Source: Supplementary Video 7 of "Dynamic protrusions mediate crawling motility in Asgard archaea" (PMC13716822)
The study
The authors set up oxygen-free live-cell microscopy for two cultivated Asgard archaea, film cells that have attached to glass, measure cell shape and position over time, and test actin inhibitors.

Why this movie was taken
It is part of the basic description of untreated Candidatus Lokiarchaeum ossiferum, grown as an enrichment culture that also contains bacteria. Cells typically have a central cell body with thin protrusions. Nothing is fluorescently labelled; contrast is optical only. Left panel: upright phase contrast, 2 s per frame, clock running to 14:58. Right panel: inverted differential interference contrast (DIC), a separate experiment, 10 s per frame, clock running to 49:50. The clocks (printed as 00:00:00 min, apparently h:min:s) differ, so the panels are not synchronised in real time; the right one may stop earlier. Scale bars 5 µm. Other round objects and rings are not identified.

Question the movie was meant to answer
What do the cell body and protrusions of an adherent cell do over time, and does the cell's position on the glass change?

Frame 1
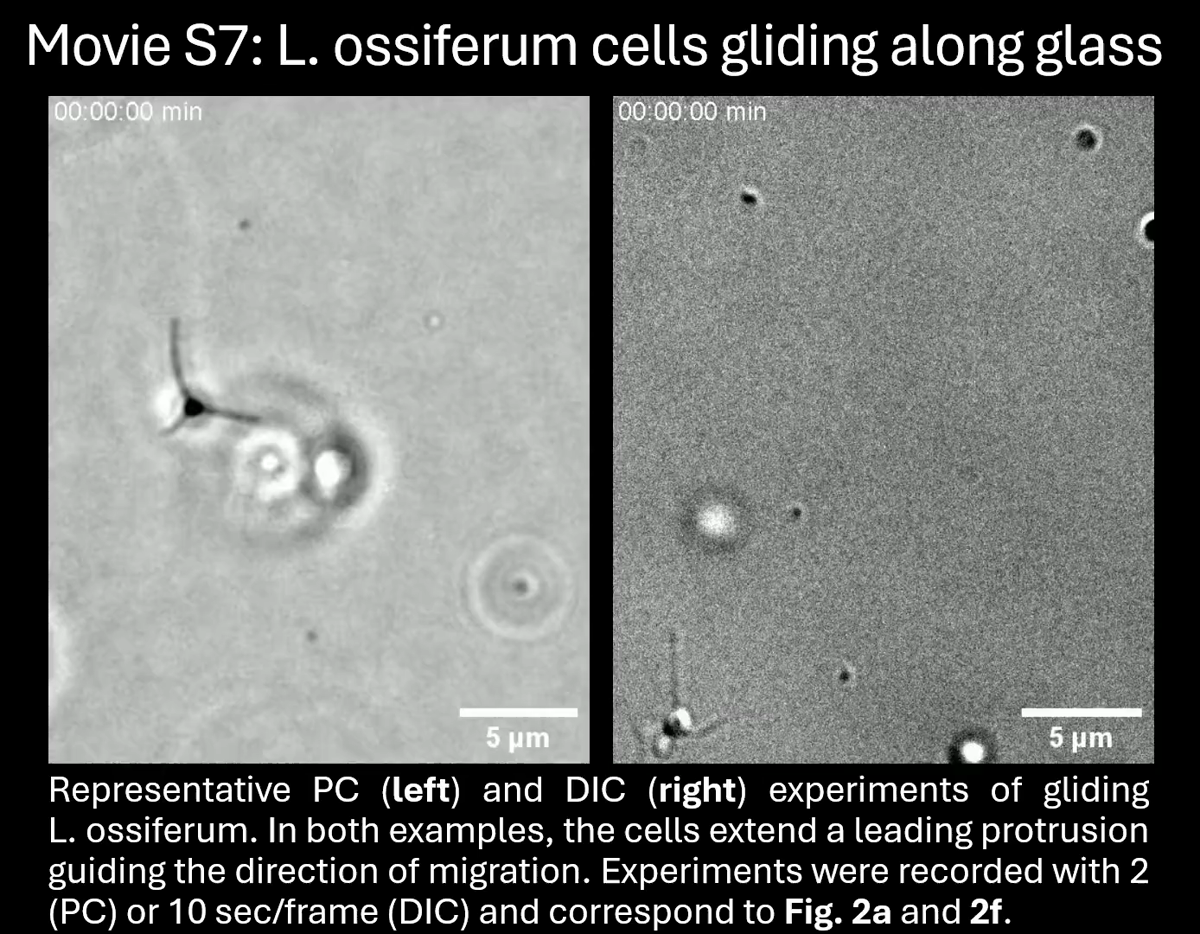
*Ca.* Lokiarchaeum ossiferum is an anaerobic Asgard archaeon, a lineage close to the ancestry of eukaryotes. Each cell has a small body bounded by a single membrane, from which thin protrusions extend. Earlier cryo-electron tomography found filaments of its actin homologue, Lokiactin, in both bodies and protrusions, and Asgard genomes also encode actin regulators such as profilins and gelsolin-like proteins. An actin scaffold could therefore support or remodel the protrusions, but nothing is labelled here, so filaments and adhesion sites cannot be seen.

In the phase-contrast experiment, the cell is already polarised into distinct arms: a compact, roughly 1 µm body tapers into two slender protrusions about 3–4 µm long and one short stub, giving it a three-cornered outline. Their sharp focus suggests that they lie close to the glass, and the tapered corners might reflect tension between attachment points. The separate DIC cell also has a small body, with one straight protrusion of about 4 µm and fainter side arms.

The caption says these cells glide behind a leading protrusion, but one frame shows neither movement nor which arm leads. The test is whether an arm extends first and the body follows, relative to stationary neighbouring objects, rather than drifting passively.

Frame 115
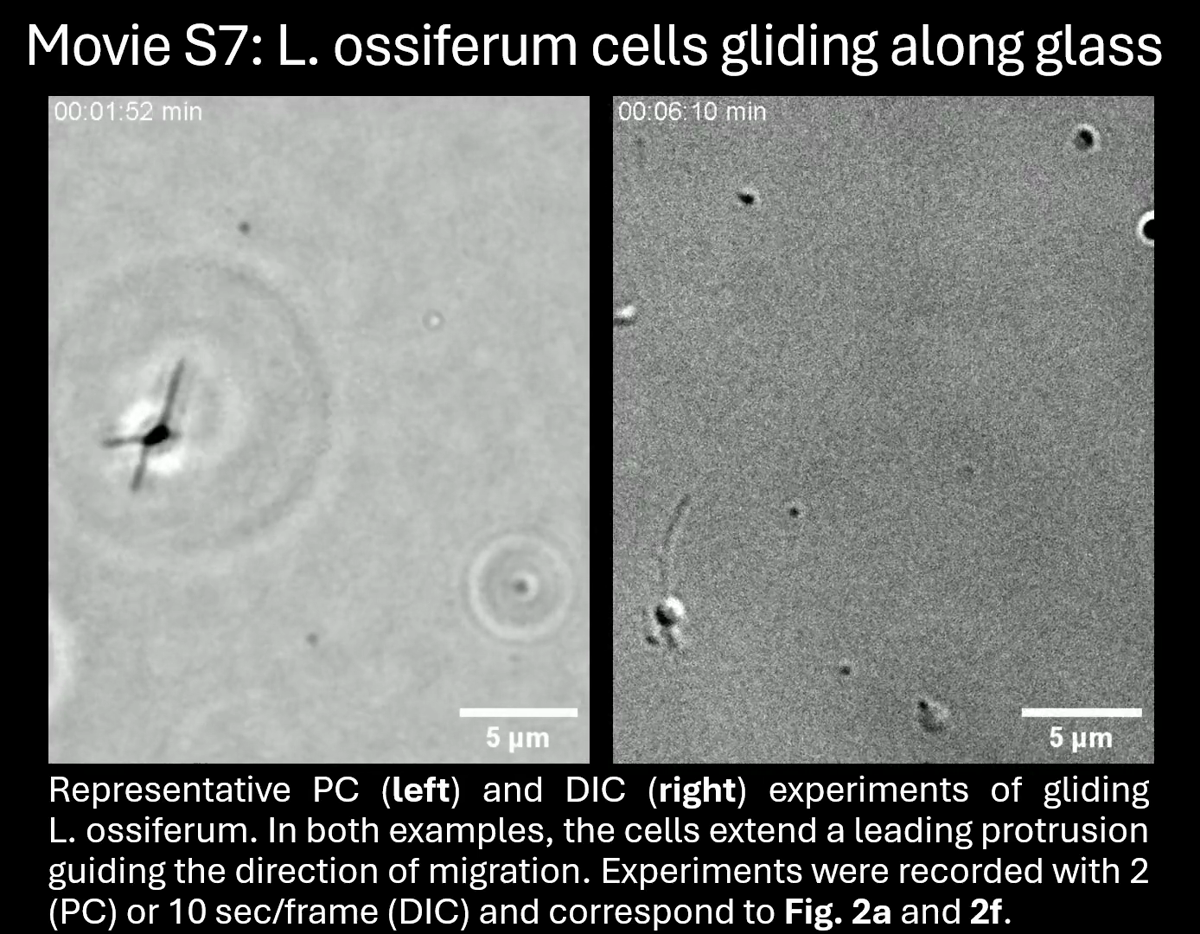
The DIC cell now passes the test set earlier: it extends an arm first, and its body follows in steps. The body barely moves for about 3 min while the long protrusion grows from roughly 4 to nearly 6 µm. It then advances about 2 µm by 4 min, slows almost to a halt, and between 5:00 and 5:20 jumps another 2 µm while the arm tip stays nearly in place. It ends nearly 5 µm along the arm's direction, with short arms trailing. Nearby small objects hardly shift, which argues against stage drift, although a large particle beside the body just before the jump could have nudged it. The arm tip probably grips the glass while tension along the arm draws the body forward; Lokiactin might support this, but neither force nor filaments are visible.

The phase-contrast cell mainly repositions its arms. A side arm swings round and leaves view within 18 s, while the long arm grows to about 4.6 µm. From 36 s the long arm bends and whips about; by 48 s its outer part reverses contrast, as expected if it lifts off the glass, and shorter arms in other directions replace it as the body shifts about 1 µm. Its net displacement is about 2 µm. The arms may therefore swing out of focus as well as retract, so the earlier idea that they were all anchored is doubtful.

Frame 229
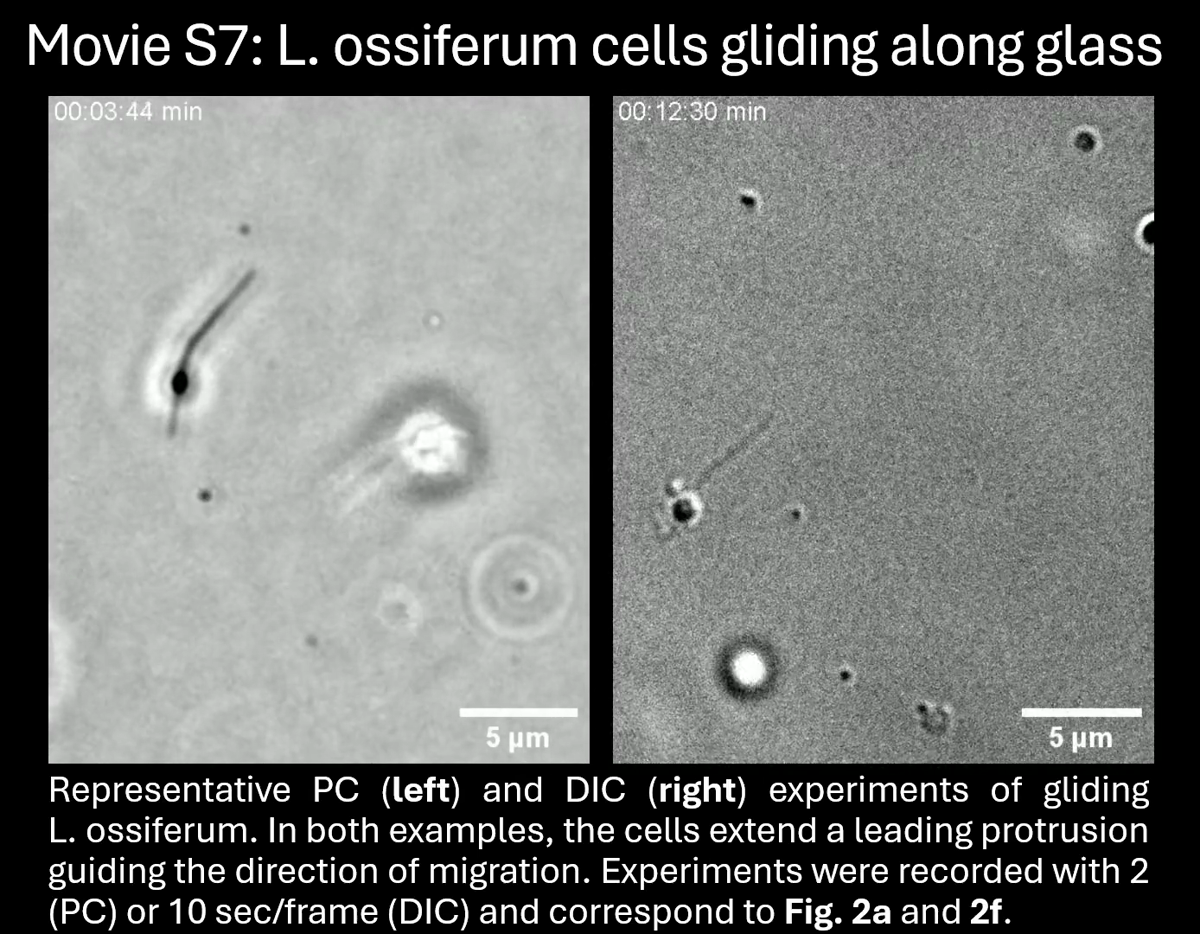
The phase-contrast cell now switches to directed gliding. For about a minute its body barely moves while one arm grows from roughly 3.3 to 5.4 µm. From about 2:50 the body advances along that arm, fastest in the last 20 s, for a net 2.4 µm. The tip keeps advancing too, so extension continues during traction. Nearby small objects stay fixed, which rules out stage drift. The side arms shorten, leaving one thin trailing arm; they may be releasing the glass and perhaps returning membrane to the cell.

The DIC cell moves in steps. Its arm first lengthens to nearly 6 µm; then between 9:20 and 10:20 the body jumps about 2 µm while the faint tip stays nearly in place, shortening the arm to about 3.6 µm. The arm then regrows to about 5 µm in a new direction. A gripping tip and a shortening arm would explain this, but whether Lokiactin turnover, a motor or membrane tension supplies the force cannot be seen.

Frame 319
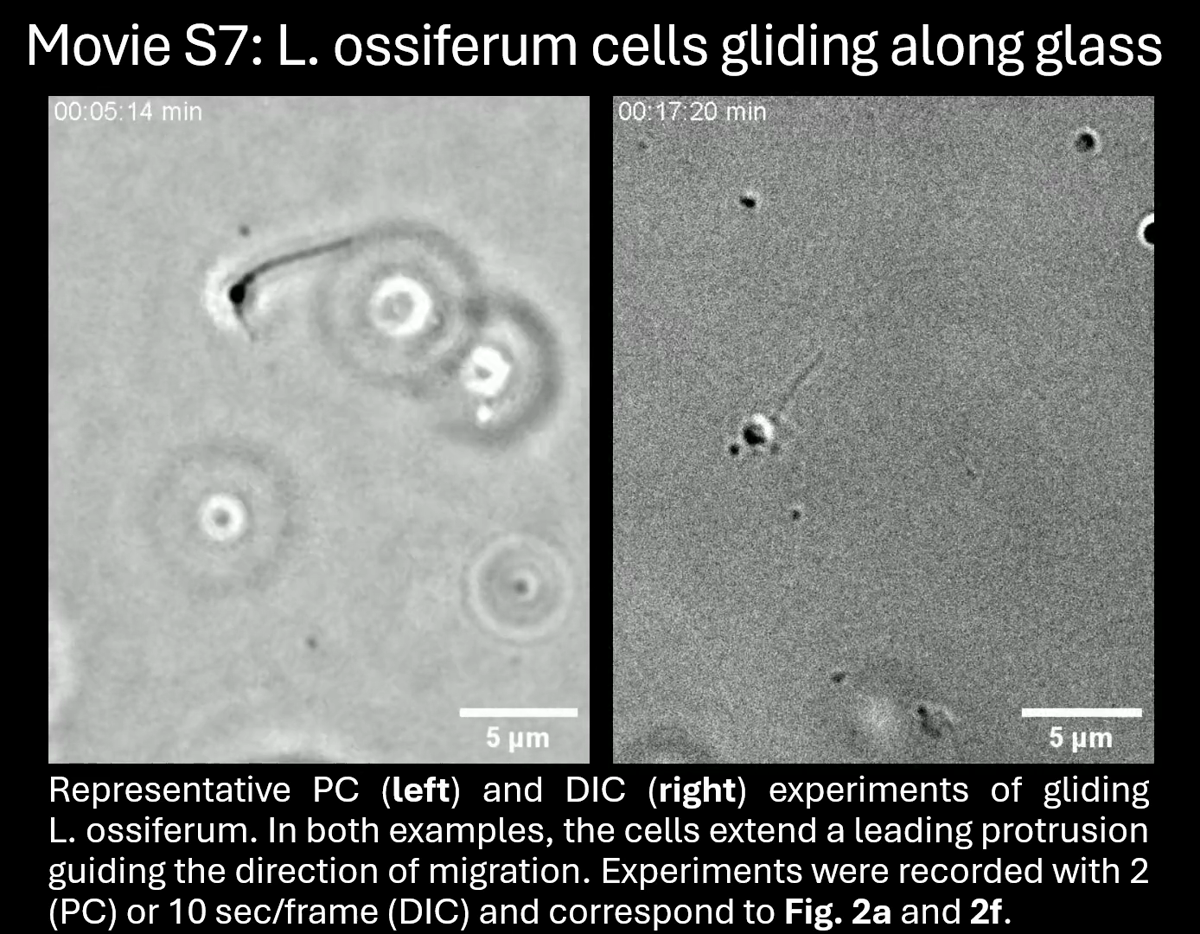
The phase-contrast cell now glides in steps and steers. Between 3:44 and 4:28 its body creeps about 0.6 µm while the leading arm lengthens to roughly 6 µm, its far end bending to a new heading, and the tip of the trailing arm stays put. After a 10 s standstill the body jumps about 1.8 µm within one 2 s interval, by 4:40; the trailing tip comes forward in the same interval and the leading arm shortens to about 5 µm. So fast a snap, with no particle nearby, suggests stored tension freed when a rear attachment yields. The tail could instead be dragged passively, since adhesion is not visible. After a pause the body advances about 1.3 µm between 5:04 and 5:08, and the trailing arm swings to the other side. The body follows the bent arm, so the arm sets direction.

The DIC cell advances about 4.4 µm unevenly, its arm shortening from about 5.4 to 4.4 µm. From about 13:30 the arm forks, and by 15:00 both prongs are about 2 µm long. The body draws up to the fork, where one prong becomes the leader and the other dwindles to a stub by 17:20, so the cell apparently chooses between two fronts. In both experiments some neighbours stay fixed while floating particles come and go, so bulk flow is an unlikely driver.

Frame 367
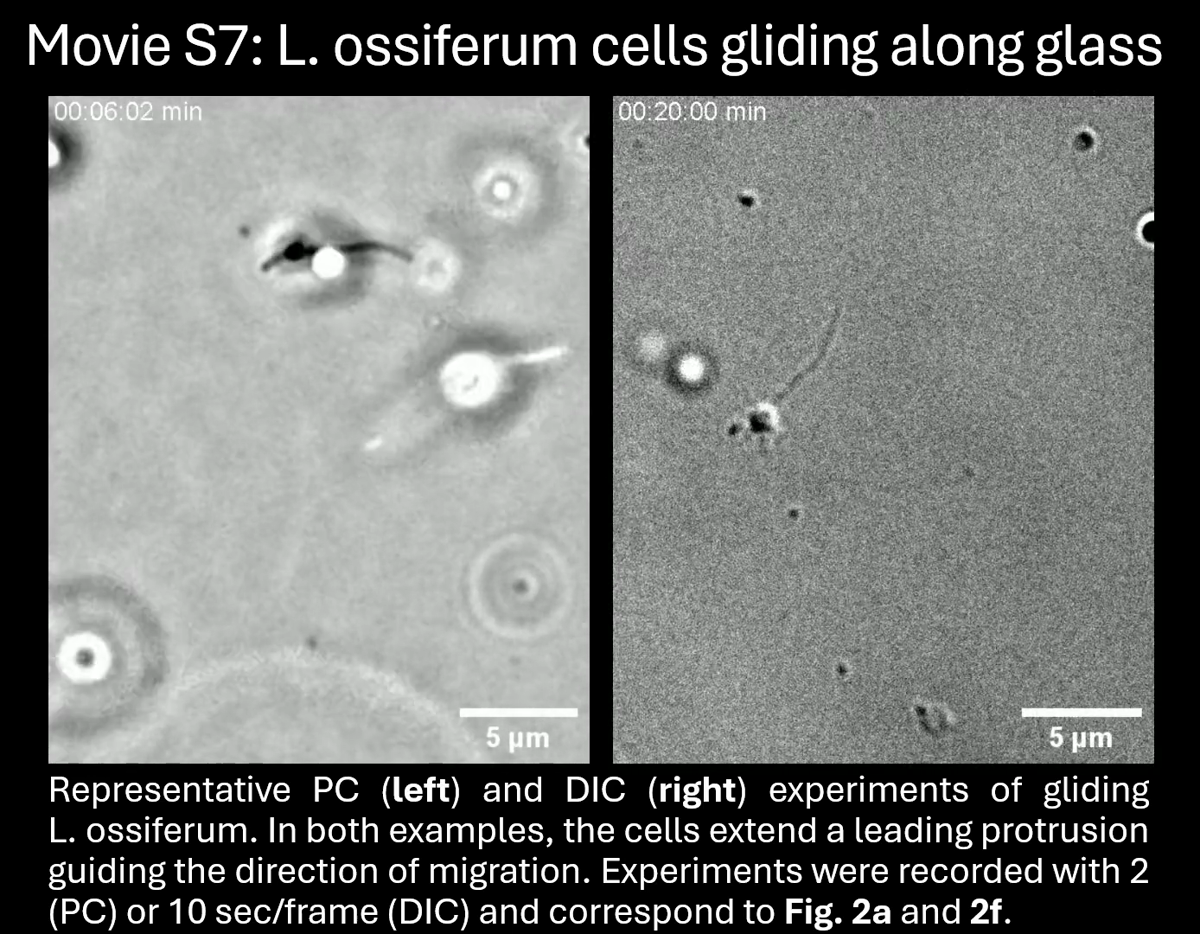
The phase-contrast cell now glides more smoothly. Its body covers about 3 µm in 48 s, at roughly 0.05–0.07 µm/s, then speeds up to about 0.1 µm/s in the last 8 s. Until about 5:54 the leading tip advances almost in step, so extension and body movement are nearly balanced. In the final burst the tip holds still while the arm shortens from about 5.7 to 4.9 µm, as expected if a gripping tip lets the arm pull the body. The stubby side arm swings behind the body, consistent with a weakly attached tail. A round particle drifts across the arm and reverses course, yet the cell keeps its heading and a small neighbour stays fixed, so flow is still an unlikely driver.

The DIC cell is in the extension phase: its body moves only about 0.6 µm in 160 s, while its arm grows steadily from about 4.5 to nearly 6 µm and bends to a new heading. Lokiactin assembly could drive that growth, but membrane flow or unfolding of stored arm length is also possible.

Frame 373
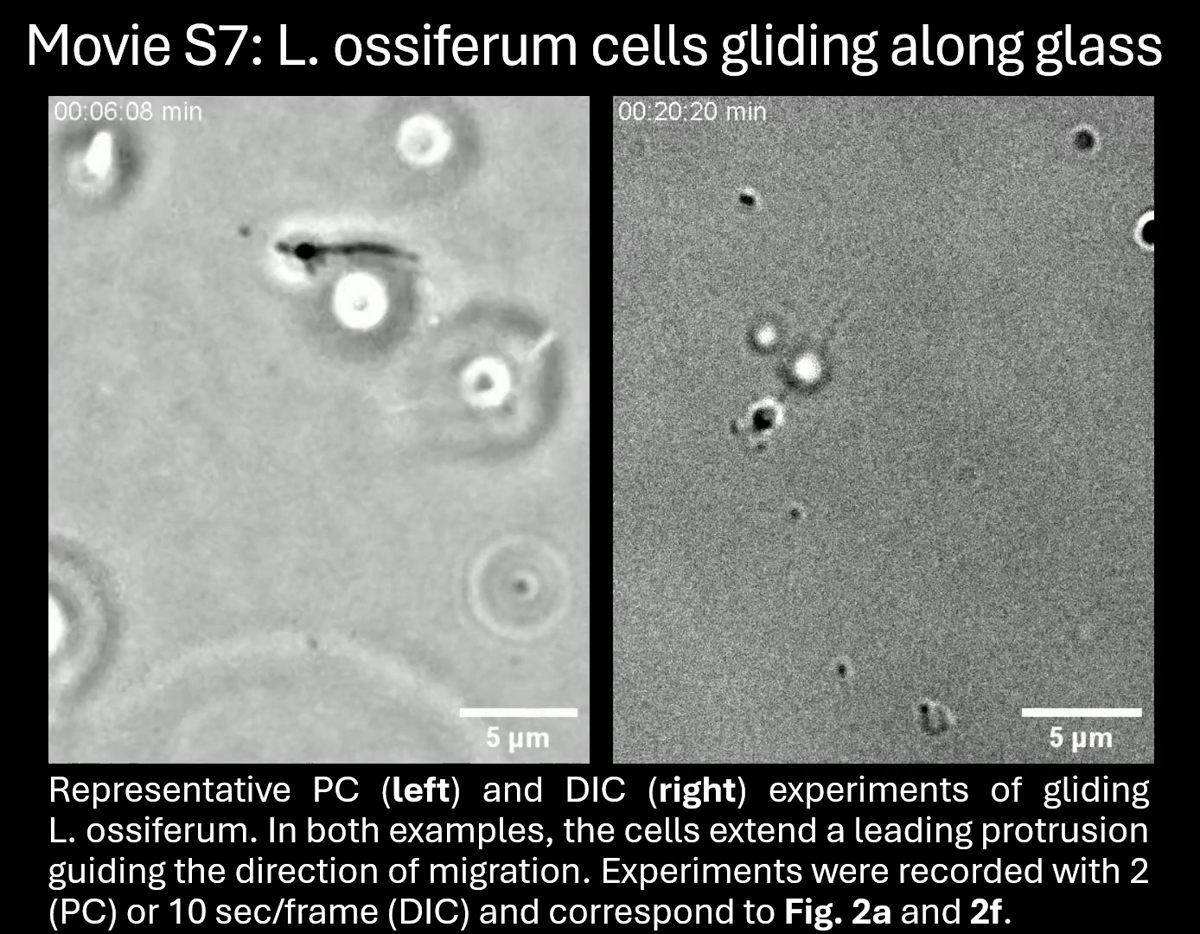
The phase-contrast cell keeps gliding, and its tail now comes round. Over 6 s the body advances about 0.4 µm, close to its earlier pace, while the leading arm stays about 4.7–4.9 µm long because its tip also creeps forward. The rear end holds until 6:04, then by 6:06 swings about 1 µm into line with the leading arm, over the interval with the largest body step. That fits a weak rear attachment letting go under tension, although a floppy tail swept round would look similar. The arm's darker middle may reflect the halo of the passing particle, so it is not evidence of thickening.

The DIC cell's body barely moves, so it still appears to be in its extension phase. Two floating particles drift about 5 µm past it in 20 s, yet body and visible arm stay nearly in place, strengthening the case for attachment. The particles partly hide the arm, so further growth is uncertain.

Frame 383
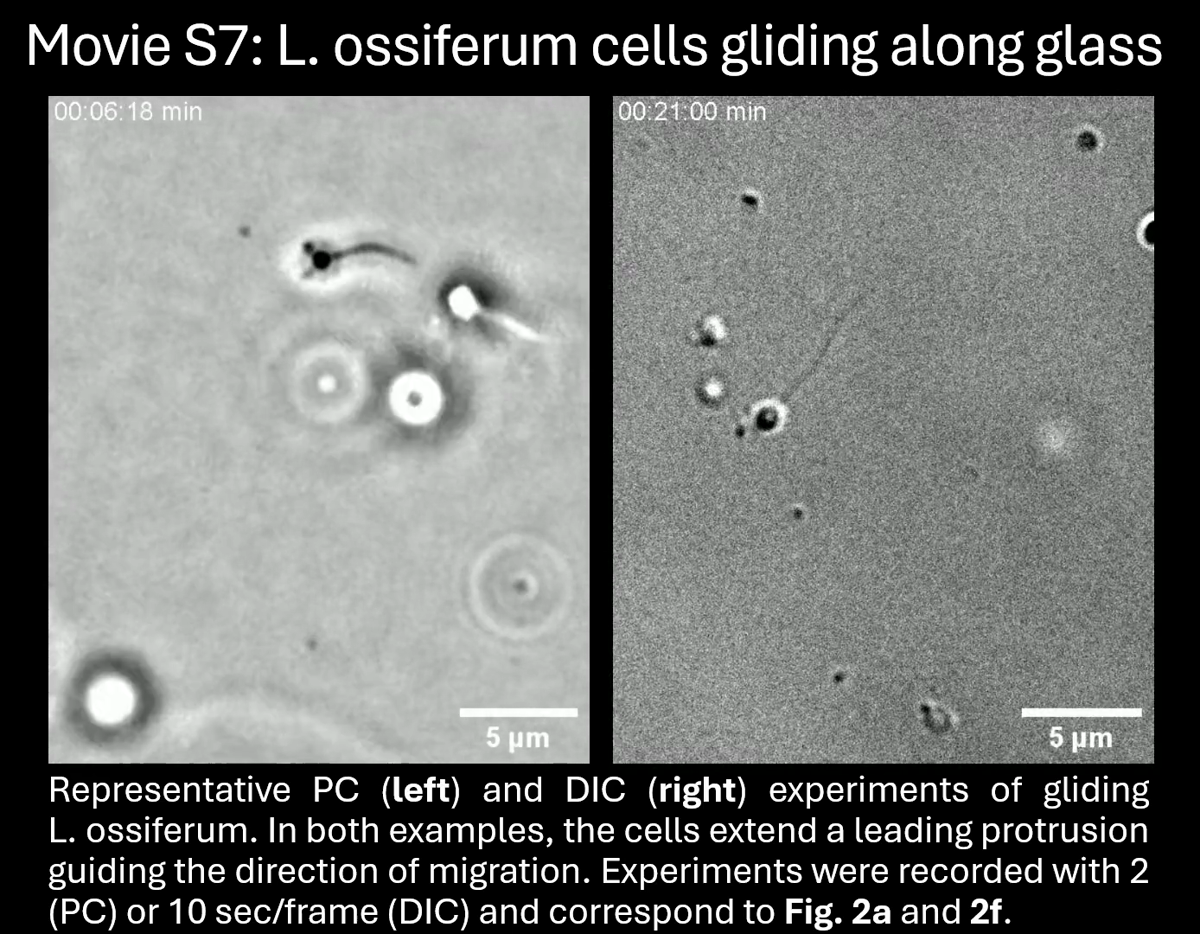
The phase-contrast cell is pulling in on itself as it moves, and its leading arm no longer looks like a taut rope. The body advances about 0.7 µm in 10 s, almost all of it between 6:12 and 6:14, then stalls. A fast particle lies beside the arm at 6:14, so a nudge may have helped this step. The leading tip stays in place, so the body-to-tip distance falls from about 4.8 to 4.0 µm. The arm shortens but also bows, and stays bowed after the particle has gone, which suggests slack or adhesion along a curved path. Tension between tip and body cannot be the whole explanation here. The rear arm comes forward in the same step and shortens slightly, consistent with partial retraction or tilting out of focus. The tip holds while particles pass, which supports attachment there.

The DIC cell is still extending without advancing: its tiny body shift matches that of nearby objects. With the particles clear of the arm, it measures roughly 6.5 µm, longer than at 20:00, which resolves the earlier uncertainty in favour of continued growth, although the faint tip makes the amount approximate.

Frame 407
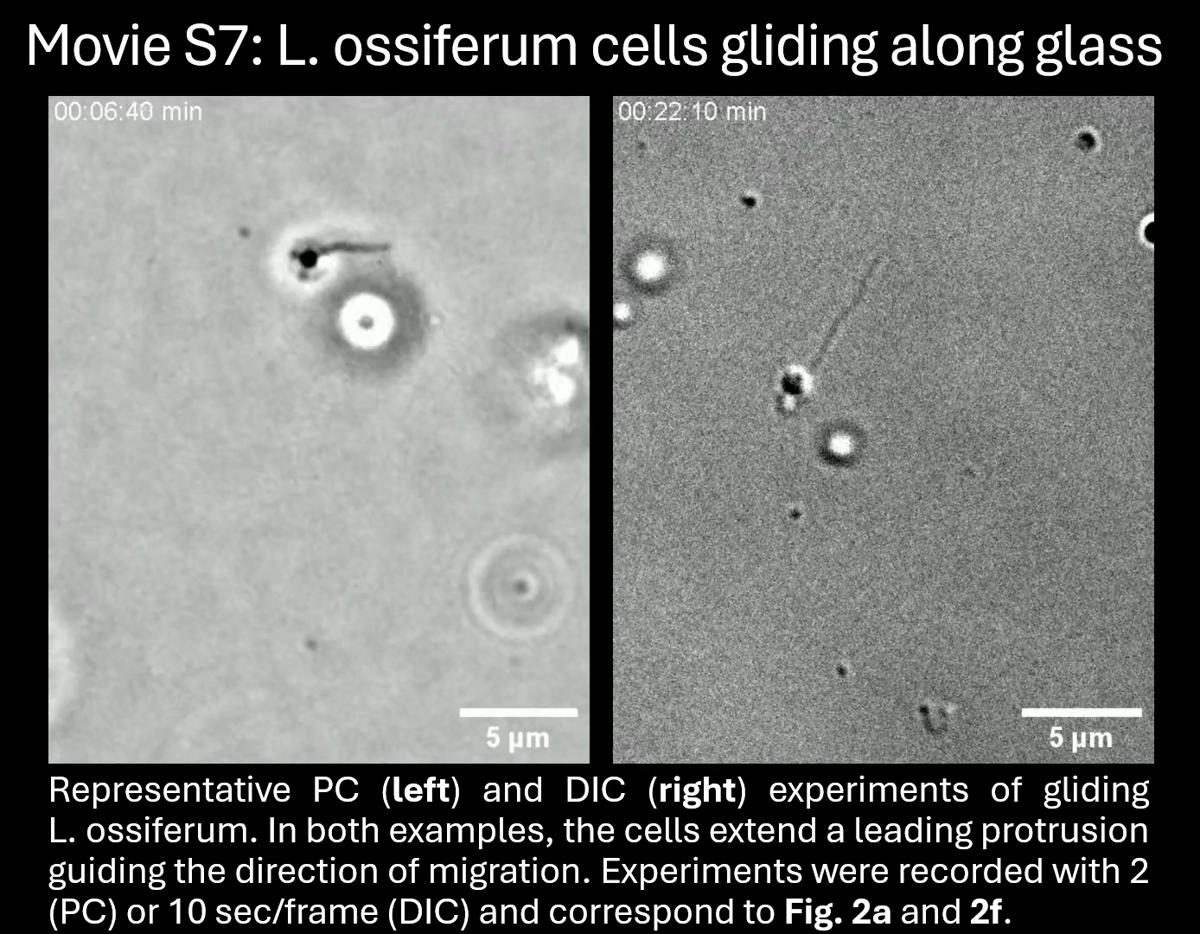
The phase-contrast cell has lost its forward drive and appears to have let go at its leading tip. Within 4 s of 6:18 the tip comes back about 1 µm. The arm then pivots through more than 1 µm and swings partly back while the bow straightens. The body slips backward about 0.5 µm, in two small shifts, and the arm ends near 3.5 µm. A tip still gripping the glass should not sweep sideways like this, so the attachment I inferred at 6:18 was at best temporary. A large particle passes close by as the tip first moves and could have nudged it, but the swing continues after it leaves. Retraction would shorten the arm, although tilting out of focus could look the same. A thin side arm shows briefly, perhaps probing for a new hold.

The DIC cell ends its extension phase. Its body holds until 21:20, jumps about 1 µm by 21:40, pauses, then advances again, for about 1.8 µm in total, while neighbours stay put. Its arm remains 6–6.5 µm long because the tip advances too, so extension continues during body movement.

